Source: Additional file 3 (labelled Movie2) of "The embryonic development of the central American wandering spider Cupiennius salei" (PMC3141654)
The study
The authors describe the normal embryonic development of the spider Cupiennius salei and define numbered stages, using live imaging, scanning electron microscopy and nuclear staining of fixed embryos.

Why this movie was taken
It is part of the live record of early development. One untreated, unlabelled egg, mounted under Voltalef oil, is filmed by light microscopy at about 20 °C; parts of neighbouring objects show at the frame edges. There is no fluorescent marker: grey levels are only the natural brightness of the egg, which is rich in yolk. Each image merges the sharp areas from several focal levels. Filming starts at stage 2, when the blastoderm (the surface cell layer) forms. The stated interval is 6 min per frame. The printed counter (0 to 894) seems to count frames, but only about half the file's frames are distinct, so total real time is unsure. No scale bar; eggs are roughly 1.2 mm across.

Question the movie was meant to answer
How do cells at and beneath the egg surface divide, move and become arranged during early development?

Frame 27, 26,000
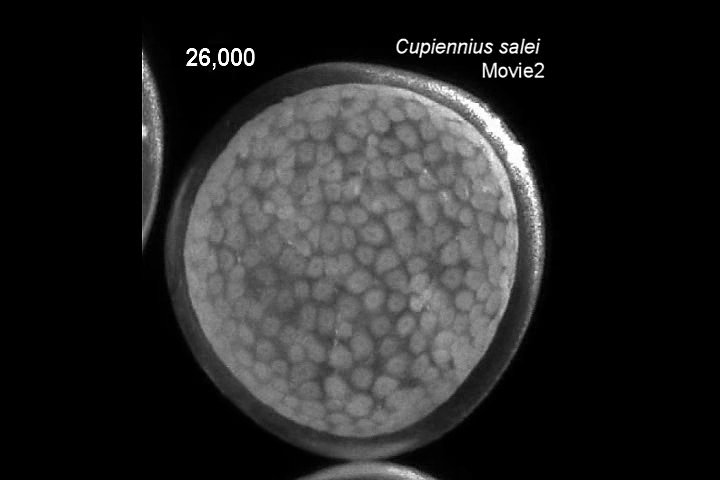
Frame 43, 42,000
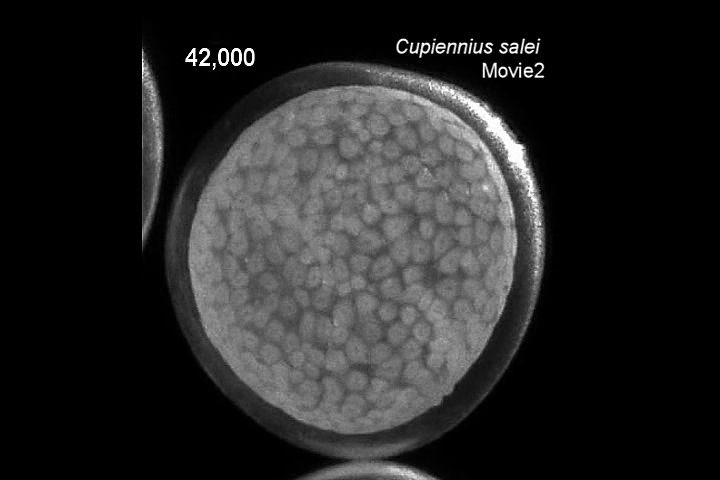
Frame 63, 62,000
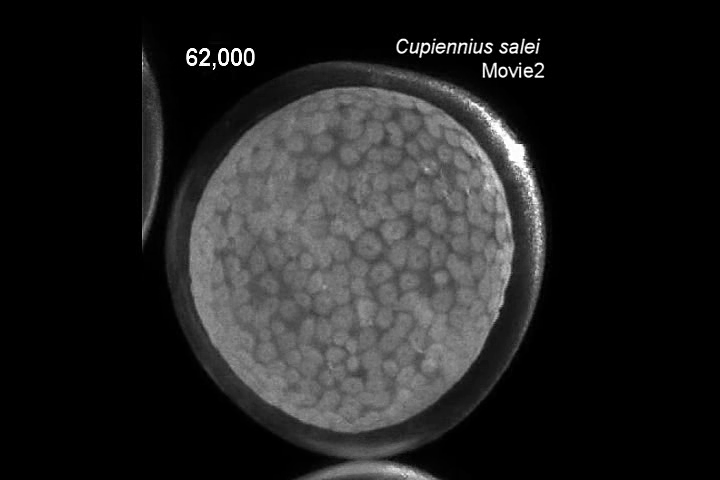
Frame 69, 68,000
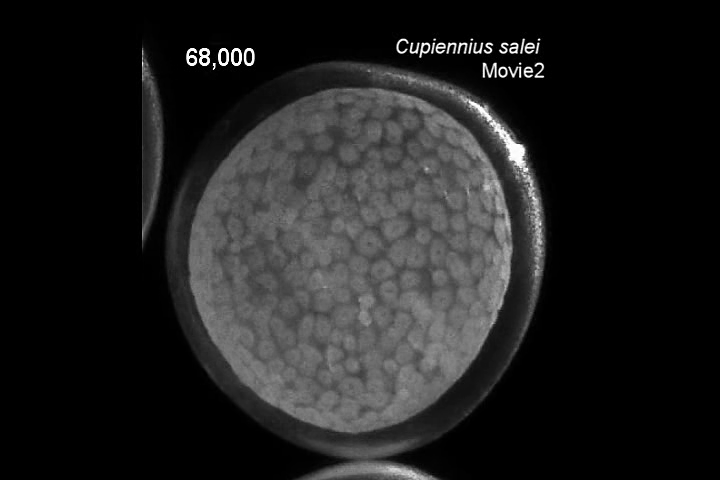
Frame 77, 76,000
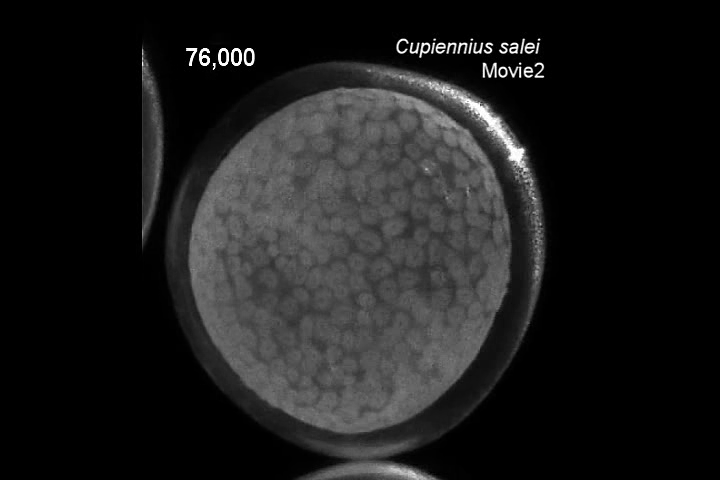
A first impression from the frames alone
The region that later forms the primary thickening is already paler and finer-grained in the early hours. Frames: from about clock 24-42 the upper-left part of the blastoderm looks smoother and paler, with weaker cell borders. This difference persists through clocks 62, 82, 128 and 204. The star-shaped pale patch gathers in or beside this region by clock 280-348, many nominal hours later. Known: in spiders the germ disc forms by condensation of surface cells, and an earlier visible cue for its site is not part of the background. Inference: cells there may divide earlier, hold less yolk or be more crowded, so the site may be marked well before cells converge. Uneven lighting, focus merging and compression could produce part of this difference.

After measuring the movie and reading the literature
Pale sector beside the spider's future gastrulation site
In one filmed wandering-spider egg, a sector of the surface lost the dark gaps between its cells as the egg contracted, and the cell cluster that starts gastrulation later appeared beside it, but four other eggs did not show such an early sign, so the link may be chance.

Two tests came out against the early-marker idea. First, in the second movie's four eggs, at frames matched by contraction to clock 42-82, the later site is not unusually pale: 1 of 4 at frame 160, and that one faces the lamp. Second, at clock 42-52 this egg has two strong pale patches and only one lies near the later thickening; the other, stronger one fades.

The primary thickening is the cell mass of spider gastrulation. The source says Cupiennius cells stay more or less evenly distributed until the blastopore gathers.

The first reader did see a real difference. At clock 10, gap contrast is equal on the upper left and upper right. As the egg contracts, gaps on the right darken while those on the left stay filled (0.683 v 0.765 at clock 34), and this lasts to clock 266; cell tops are near-equal at clock 52. Close-ups show separated cells on the right and a merging sheet on the left. Blurring the right side to the same ratio destroys far more fine detail than the left has lost, so blur alone does not explain it. Lamp geometry and focus merging remain possible, and an illumination change spoils clock 64-82.

'Finer-grained' is not supported: cell counts in the sector are not raised and activity peaks fall together. These are weak nulls, because low contrast hides cells and the detector misses later divisions.

The tissue moves little: the site shifts about 10 pixels when tracked back. The pale arm matches the clock-268 pattern best unrotated, but the compact spot at 460 only weakly, and its peak lies about 50 pixels from the spot.

Later paling has some support. From frame 200 the four eggs pooled are brighter at the future site (mean percentile 0.81, p=0.013), in the top fifth in 2 of 4 eggs at frames 200 and 220 and 4 of 4 at frame 240. The spot is obvious around frame 300. The p values are generous. The gap measure shows no such effect, but it also misses the visible spots, so it cannot decide.

The nearest known result is in Parasteatoda, where cells cluster at the future thickening shortly after contraction. I found no such report for Cupiennius.

Verdict: a gap-closed sector appearing at contraction is seen in one egg. Its cause and its link to the thickening are untested, and chance is at least as likely.

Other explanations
1. Chance overlap of patchy contraction with the site (about 40%). FOR: 1 of 2 strong patches; no early repeat. AGAINST: the pattern persists to clock 268 and leads into the star-shaped patch.
2. Optical: lamp angle, focus merging, compression, surface tilt (about 25%). FOR: lower fine texture in UL (1.27 v 1.71); illumination change; lamp at upper right. AGAINST: UL and UR start equal; blurring UR enough to match UL's ratio (sigma 3) cuts fine detail to 0.65-0.68 and cell tops to 121-122, whereas UL keeps 1.27-1.28 and 129-130; small dark gaps stay dark beside the sector (77-80 at clocks 34-96). Blur alone is therefore not enough; lighting geometry and the merging macro are not excluded.
3. Earlier division or crowding (about 10%, a sub-mechanism). FOR: a few closely packed cells left of the site by eye. AGAINST: counts not raised; activity peaks at clock 44 in UL and 46 in UR. Both tests are coarse.
4. Uneven yolk under gravity (under 10%): reported in tarantula eggs without link to polarity; cannot be tested here.

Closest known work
Nearest: PMC4982120 (passages read). In Parasteatoda 'the first sign of an asymmetry ... is visible shortly after the contraction of the embryo. Some cells cluster and eventually form the primary thickening'. Same: cue soon after contraction, at the future thickening. Differs: distinct germ disc, and a cell cluster, not a broad sector with closed gaps. It says the embryonic/extra-embryonic division in Cupiennius first becomes visible after gastrulation. Left as new: only a possible cue of this kind in Cupiennius.
PMC7128004 (passages read): tarantula without visible germ disc; white areas and spots at stages 2-3, some whiter cells later migratory. Same: pale material before the thickening. Differs: not stated to predict its site in the passages read.
PMC4618530 (passages read): opaque thickening near the germ-disc centre; early single-cell ingression in some genera, 'No' for Cupiennius.
PMC3141654: source.

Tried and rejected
Raw brightness at the site: percentile 0.6-0.9 before clock 140, not decisive. Whole-map rotation correlation: jumps from 0.54 to 0.81 across the illumination change, and mixes in fixed lighting. Gap-ratio map against brightness at clocks 348-460: ranks mostly 0.1-0.5, not significant. Cell counts and division timing: no difference, weak tests. Second movie: brightness maps swamped by the rim; single-egg azimuth tests uneven; pooled test positive only from frame 200; gap ratio negative early but fails its positive control. Blur as sole cause: rejected. Not possible here: unmerged focal planes, nuclear labels, lineage, other mounting angles.

